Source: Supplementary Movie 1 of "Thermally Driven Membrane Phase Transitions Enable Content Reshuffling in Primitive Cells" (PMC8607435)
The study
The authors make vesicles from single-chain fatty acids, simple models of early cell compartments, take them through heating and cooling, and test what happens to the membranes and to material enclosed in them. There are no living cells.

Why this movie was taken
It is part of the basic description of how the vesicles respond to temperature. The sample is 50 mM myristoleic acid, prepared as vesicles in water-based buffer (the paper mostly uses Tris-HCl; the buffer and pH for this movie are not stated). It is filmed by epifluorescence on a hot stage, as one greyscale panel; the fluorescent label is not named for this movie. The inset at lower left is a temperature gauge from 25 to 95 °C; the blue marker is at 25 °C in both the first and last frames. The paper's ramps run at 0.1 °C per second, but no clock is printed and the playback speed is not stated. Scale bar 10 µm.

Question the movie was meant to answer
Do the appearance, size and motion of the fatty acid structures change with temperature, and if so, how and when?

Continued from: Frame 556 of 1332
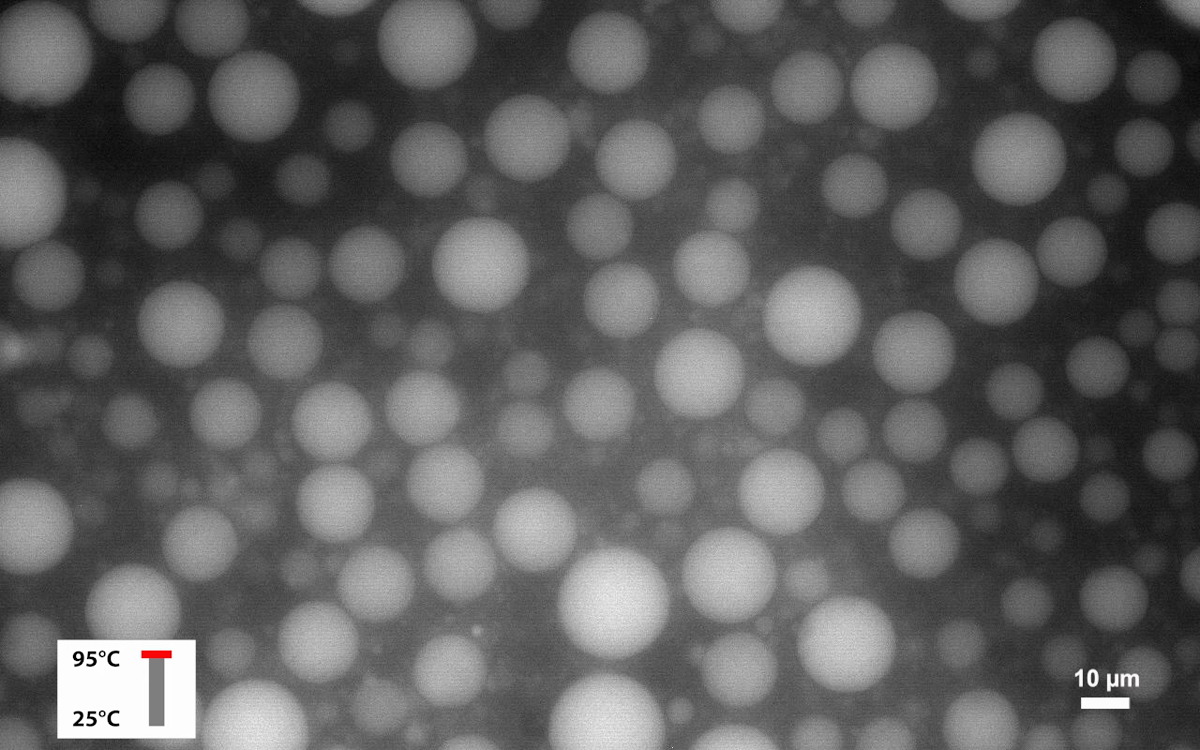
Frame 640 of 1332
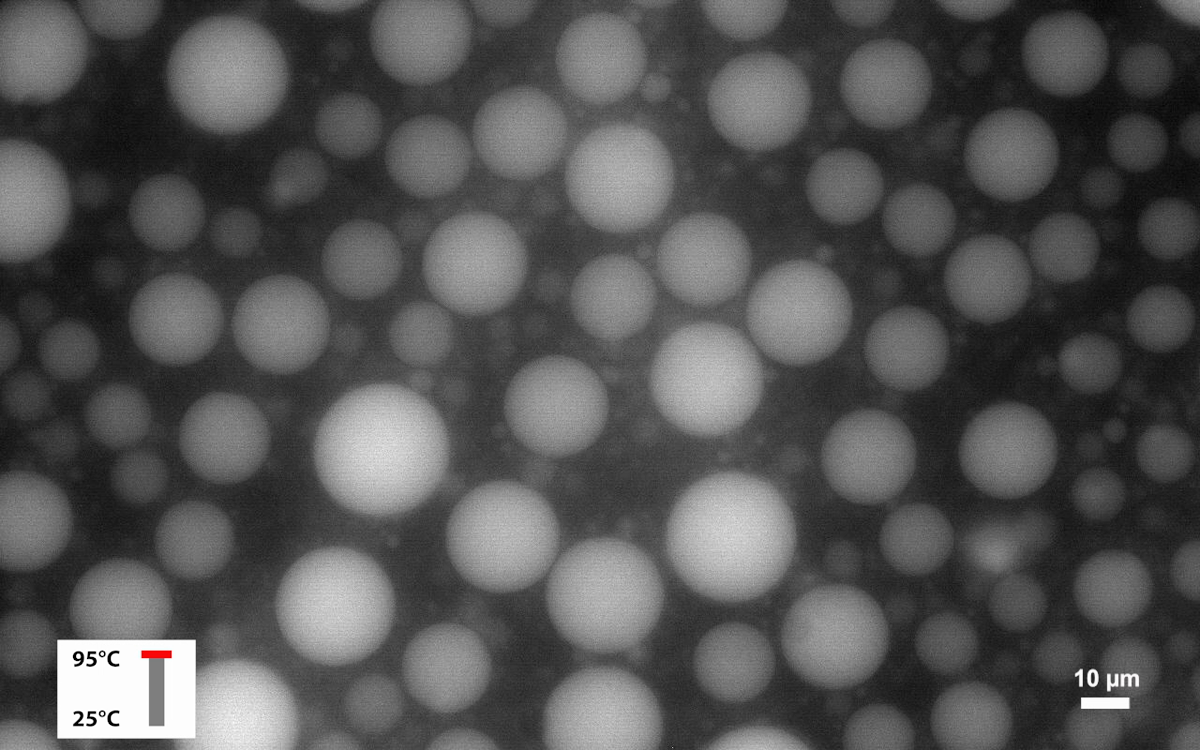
The fatty acid droplets coarsen in a cascade at a steady 95 °C: each merger puts a larger droplet against its next neighbours. Left of centre, four droplets of about 16 µm become two touching ones of about 22 µm, then a single droplet of about 28 µm, the largest so far. A quieter stretch follows, then another burst: a neighbouring pair right of centre becomes one of about 26 µm, and three droplets in the lower left become one of about 25 µm.

The 28 µm product lies nearer the 27 µm expected from pooled volume than the 31 µm from pooled surface, and the other two also lie about 1 µm above pooled volume. Oil droplets still fit best, with the small excess probably from absorbed small bodies or flattening against glass. Spaced droplets on the right widen by only a few per cent and none shrinks, still disfavouring strong Ostwald ripening. The background between droplets darkens near the centre, perhaps because they are sweeping up suspended lipid, but irregular bright aggregates still appear.

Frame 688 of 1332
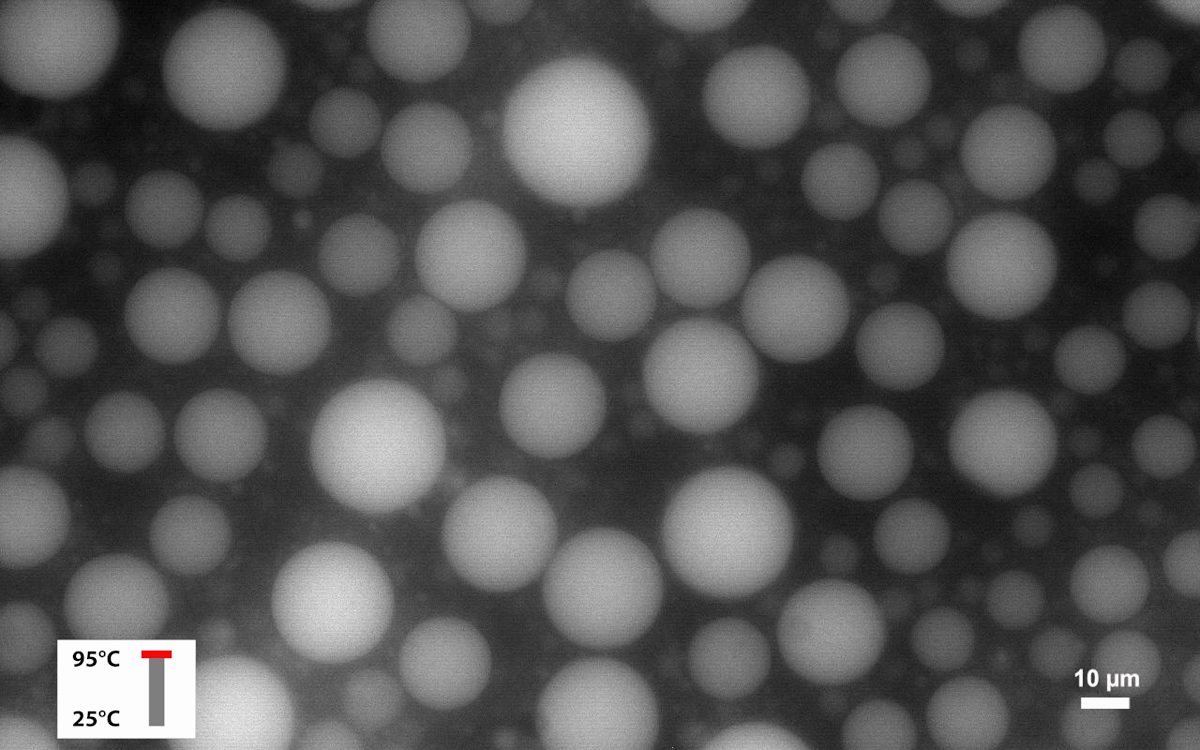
The fatty acid droplets keep coarsening at 95 °C through scattered mergers between long pauses. In the upper centre, three neighbours of about 19, 20 and 23 µm become one round droplet of about 30–31 µm, the new largest. Pooled volume predicts about 30 µm and pooled surface about 35 µm, so this three-way merger is a sharper size test than the earlier ones, favouring liquid oil over fusing vesicles. It also brightens, as expected for a thicker body of labelled lipid. A smaller pair at the left, another at the upper right and, last, one at the upper-left corner also merge.

Close contact alone does not trigger merging: the tight central cluster stays separate throughout. Charged soap at the droplet surfaces probably slows drainage of the water film between them, although overlap in depth could exaggerate contact. These unmerged droplets grow slightly, perhaps by absorbing tiny bodies, while small neighbours persist, so Ostwald ripening still looks minor.

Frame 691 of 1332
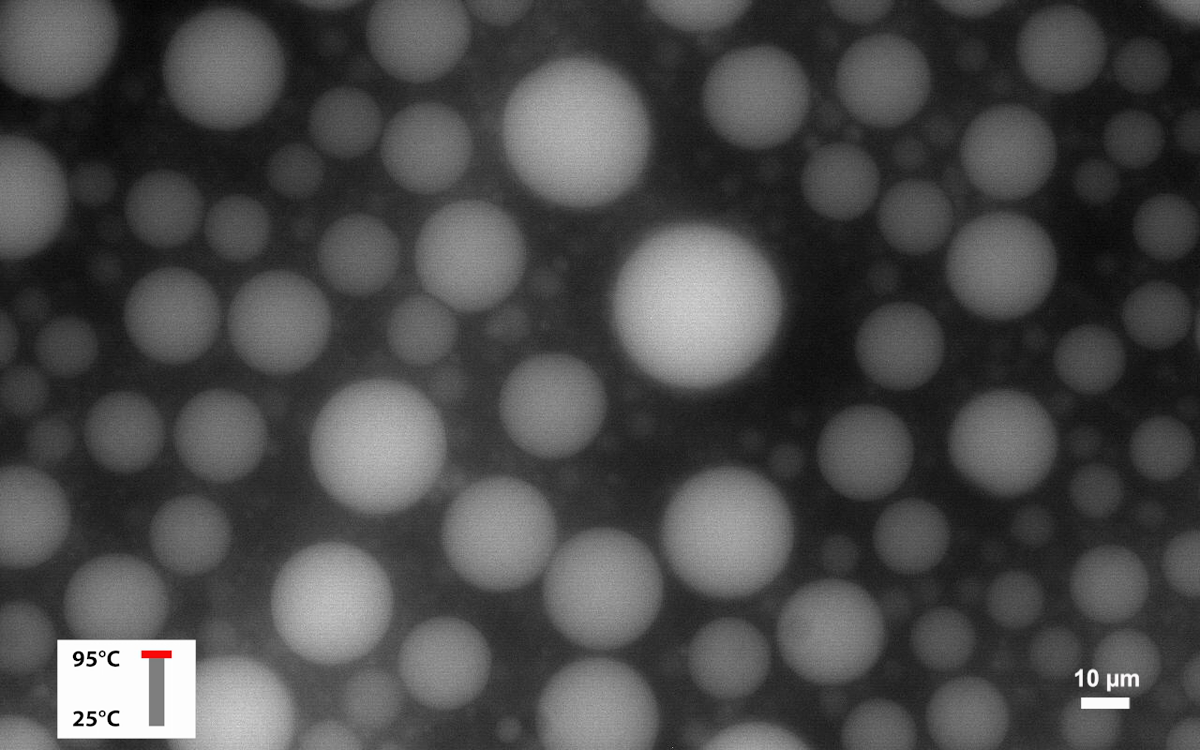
The tight central cluster, which had stayed separate for so long, has merged in one burst: four touching droplets of about 18, 20, 21 and 24 µm become a single round droplet of about 35 µm, the new largest. It is already round two frames later, perhaps a few seconds if playback tracks the paper's ramp. The order of mergers is not resolved, but probably one water film ruptured and the recoiling oil was driven into its neighbours. This fits films that drain slowly, then fail abruptly.

The product gives the clearest size test yet: pooled volume predicts about 33–34 µm and pooled surface about 42 µm, strongly favouring liquid oil over fusing vesicles. It covers roughly a third less area than its four parents and is brighter, as expected for the same labelled lipid stacked deeper.

Nearby droplets barely move or change size, including one 6 µm from the cluster and a nearly touching pair below, so the cascade stopped where contact ended.

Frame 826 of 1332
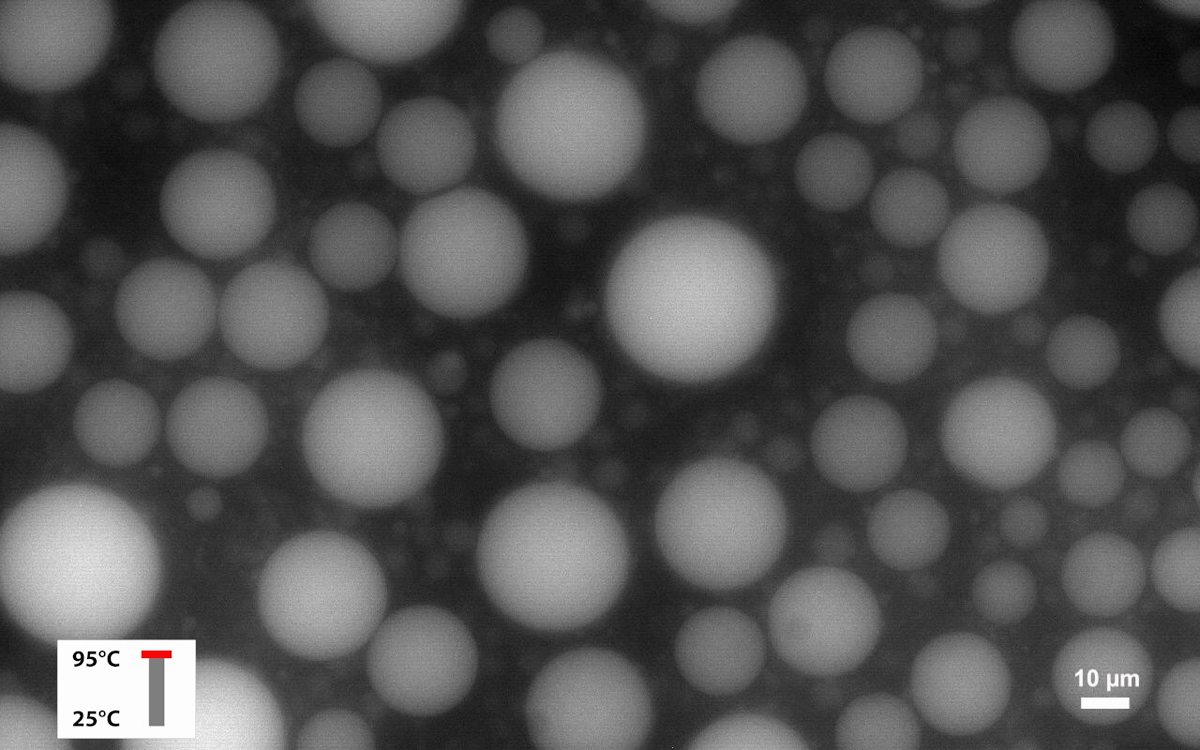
At a steady 95 °C, the fatty acid droplets keep coarsening by coalescence, in scattered bursts. The nearly touching pair below the central droplet, about 24 µm each, becomes one round body of about 31 µm, so the water film that had held them apart eventually failed too. The biggest event comes late, near the left edge, where four crowded droplets of about 18–24 µm become one brighter droplet of about 34 µm. Pooled volume predicts about 33 µm and pooled surface about 42 µm, again favouring liquid oil. Smaller groups also merge at the upper left and lower right.

The 35 µm central droplet hardly grows. Most other unmerged droplets widen by about 3–8%, roughly a fifth in volume, and small ones grow in proportion at least as much as large ones. Absorption of tiny bodies or leftover lipid explains that better than Ostwald ripening, in which small droplets should shrink. A close pair left of centre stays separate, which suggests that film rupture is partly a matter of chance. Each merger also clears space, probably making later encounters rarer.

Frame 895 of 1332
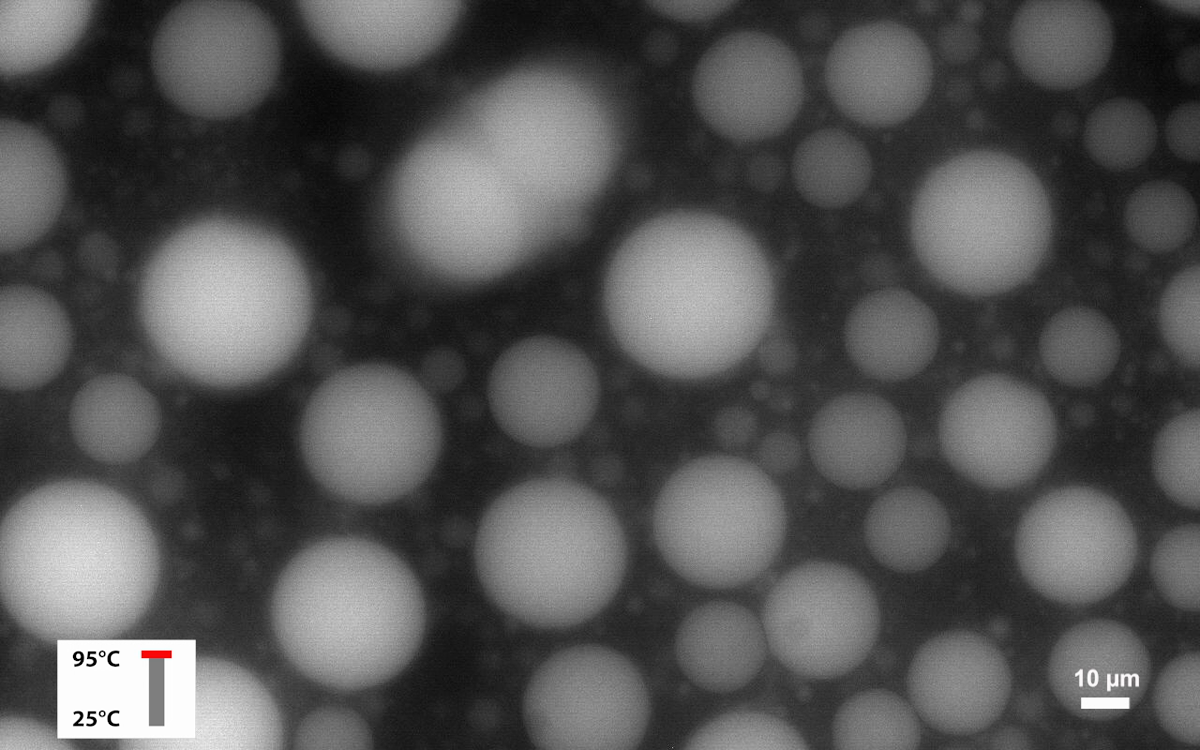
The fatty acid droplets keep coalescing at a steady 95 °C, and my suggestion that cleared space would make mergers rarer does not hold yet. Near the left side, four droplets of about 21–24 µm become one of about 36 µm, now among the largest. A lower-left pair then gives a 32 µm droplet, a trio at the upper right gives 29 µm in two steps, and three left of upper centre give about 33 µm. All lie close to the pooled-volume predictions (35, 32, 29 and 32 µm), reinforcing the liquid-oil reading. Late on, smaller neighbours at the lower right join in turn into one of about 25 µm.

The product left of upper centre touches its 31 µm neighbour for a while, then is caught apparently merging: two lobes shift toward each other within a blurred, elongated outline. Oil this size should probably round up in milliseconds, so the frame may blend before and after; completion is not shown. This fits slow film drainage followed by rapid recoil.

The isolated 35 µm central droplet is unchanged, and a touching lower-centre pair stays separate, so contact enables merging without ensuring it.

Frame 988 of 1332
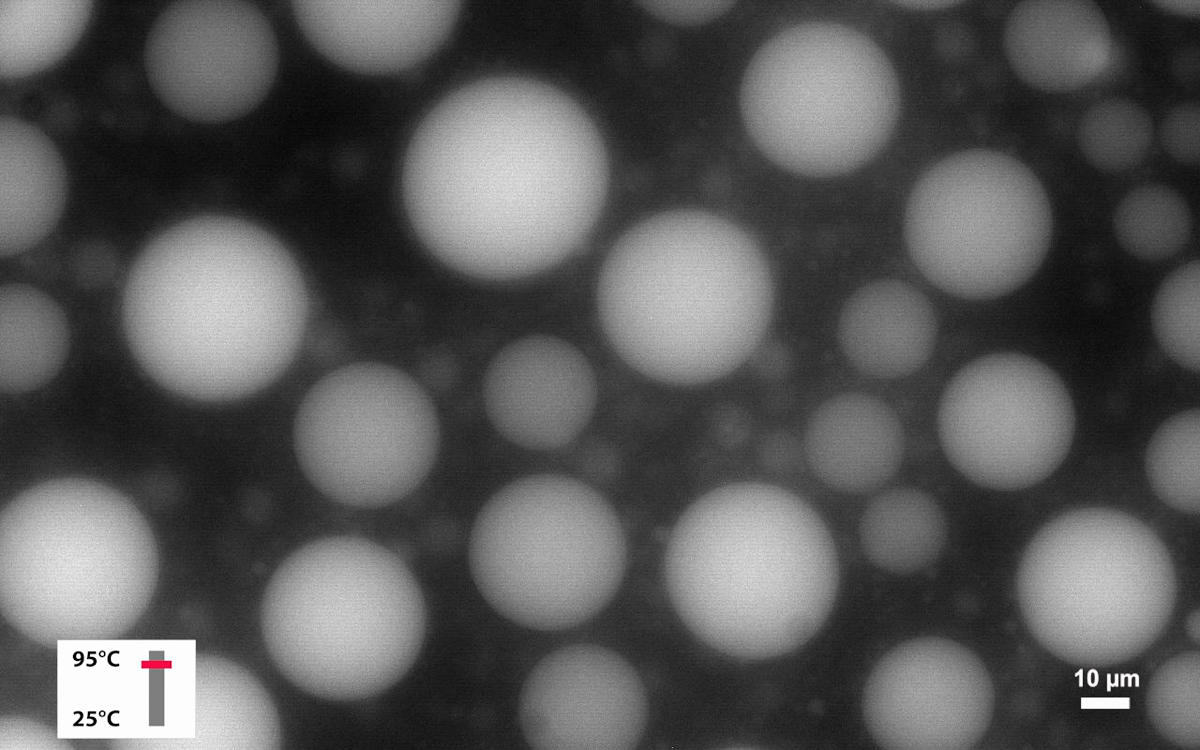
The fatty acid remains in oil droplets, and coalescence continues as cooling begins. The gauge holds at 95 °C for about a third of the interval, then falls to the mid-80s. That is below the roughly 90 °C at which droplets appeared on heating, yet none visibly dissolves or reforms membranes. This suggests hysteresis: headgroups may be regaining charge, but re-spreading bulk oil into bilayers needs uptake of water and is probably slow.

The pair caught merging is now one round, brighter droplet of about 42 µm, the new largest, near the 40 µm expected from pooled volume. The stubborn lower-centre pair and a neighbour become one of about 35 µm (volume predicts 34, surface 40) while still at 95 °C. Soon after cooling begins, between about 92 and 89 °C, three groups on the right merge, one after visibly flattening against its neighbour, as expected while a water film drains. Thermal flow may have triggered this cluster, but chance is possible. Another pair merges at lower right in the mid-80s °C, so films still rupture. Many tiny bodies between droplets fade from view as the unmerged droplets widen by about 4%, so they are probably being absorbed, though some may have left focus.

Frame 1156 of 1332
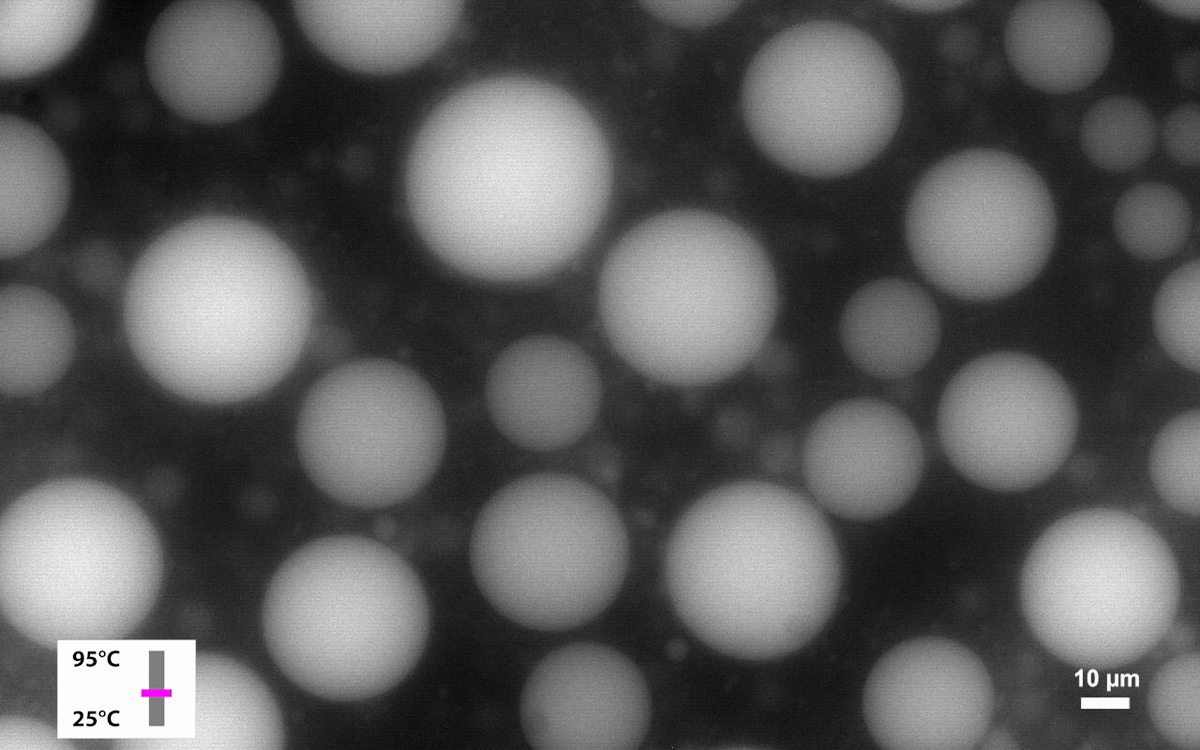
The fatty acid stays in oil droplets as it cools from the mid-80s to about 55 °C, so the hysteresis I suggested is now clear. Small compartments, not oil droplets, filled the field at these temperatures during heating, yet no droplet visibly shrinks, roughens or sheds vesicles. Cooling probably restores charge to some headgroups, but in a large droplet most lipid lies far from the water it needs to form bilayers.

Coalescence has almost stopped. In roughly five minutes at the paper's ramp rate, the only clear merger comes in the low 60s °C, right of centre: droplets of about 20 and 18 µm become one round body of about 24 µm, matching pooled volume (24 µm) better than surface (27 µm). The contents are therefore still liquid. Wider spacing and more viscous water probably make mergers rarer.

Droplet brightness shows no consistent trend beyond the brightness fluctuations seen throughout, so it does not separate bleaching from a temperature effect on the label. The droplets' slight 1–3% widening could reflect water uptake, absorption of tiny bodies or focus.

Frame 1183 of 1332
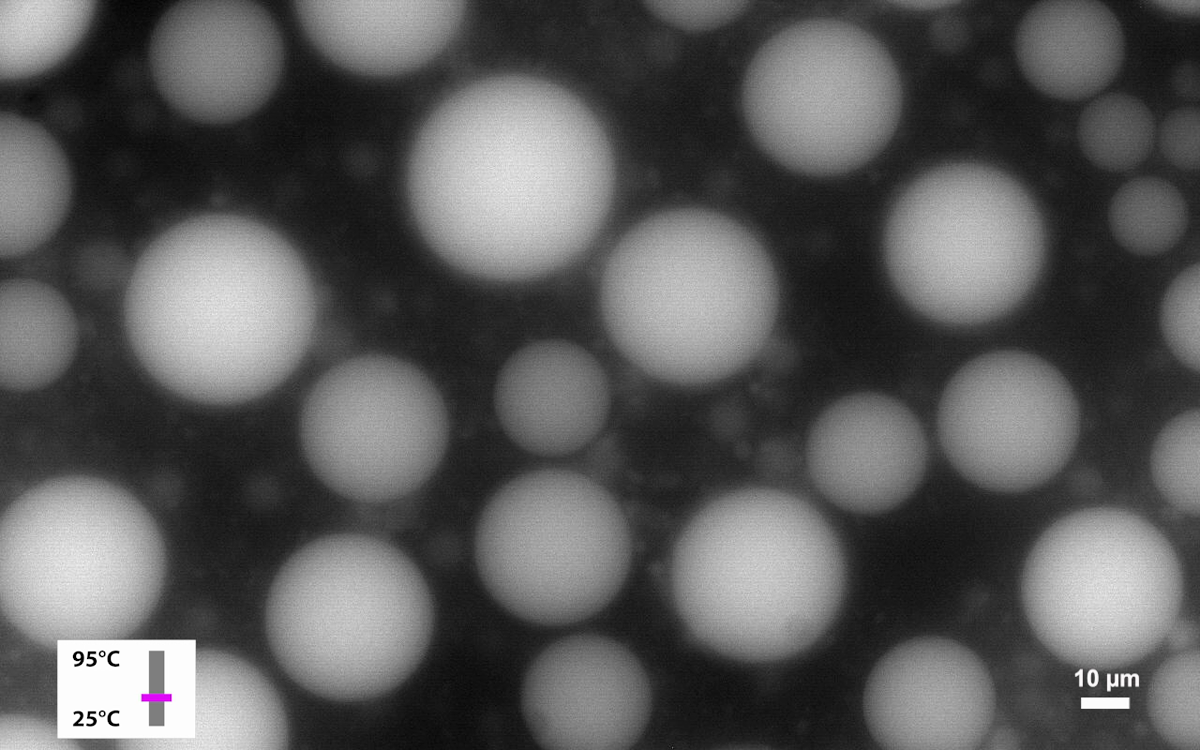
Cooling from the mid-50s to about 50 °C still leaves the fatty acid as liquid oil, with no droplet visibly shedding vesicles or returning to membrane, although small, probably membrane-bound compartments filled the field at this temperature on heating. The hysteresis therefore deepens.

Coalescence is rare but not finished. Right of centre, a droplet of about 21 µm edges to within roughly 1 µm of its 31 µm neighbour, then late in the interval the two become one round body of about 33–34 µm. Pooled volume predicts 34 µm and pooled surface 38 µm, and the product sits near their volume-weighted midpoint. It is also brighter, as expected for deeper oil. Recharged headgroups, if present, have not yet prevented film rupture.

Proximity does not mean sticking: just below, a nearly touching pair drifts slightly apart, from roughly 2 to 3 µm. Other droplets shift only a micrometre or two and keep their sizes, so neither Ostwald ripening nor dissolution is evident.

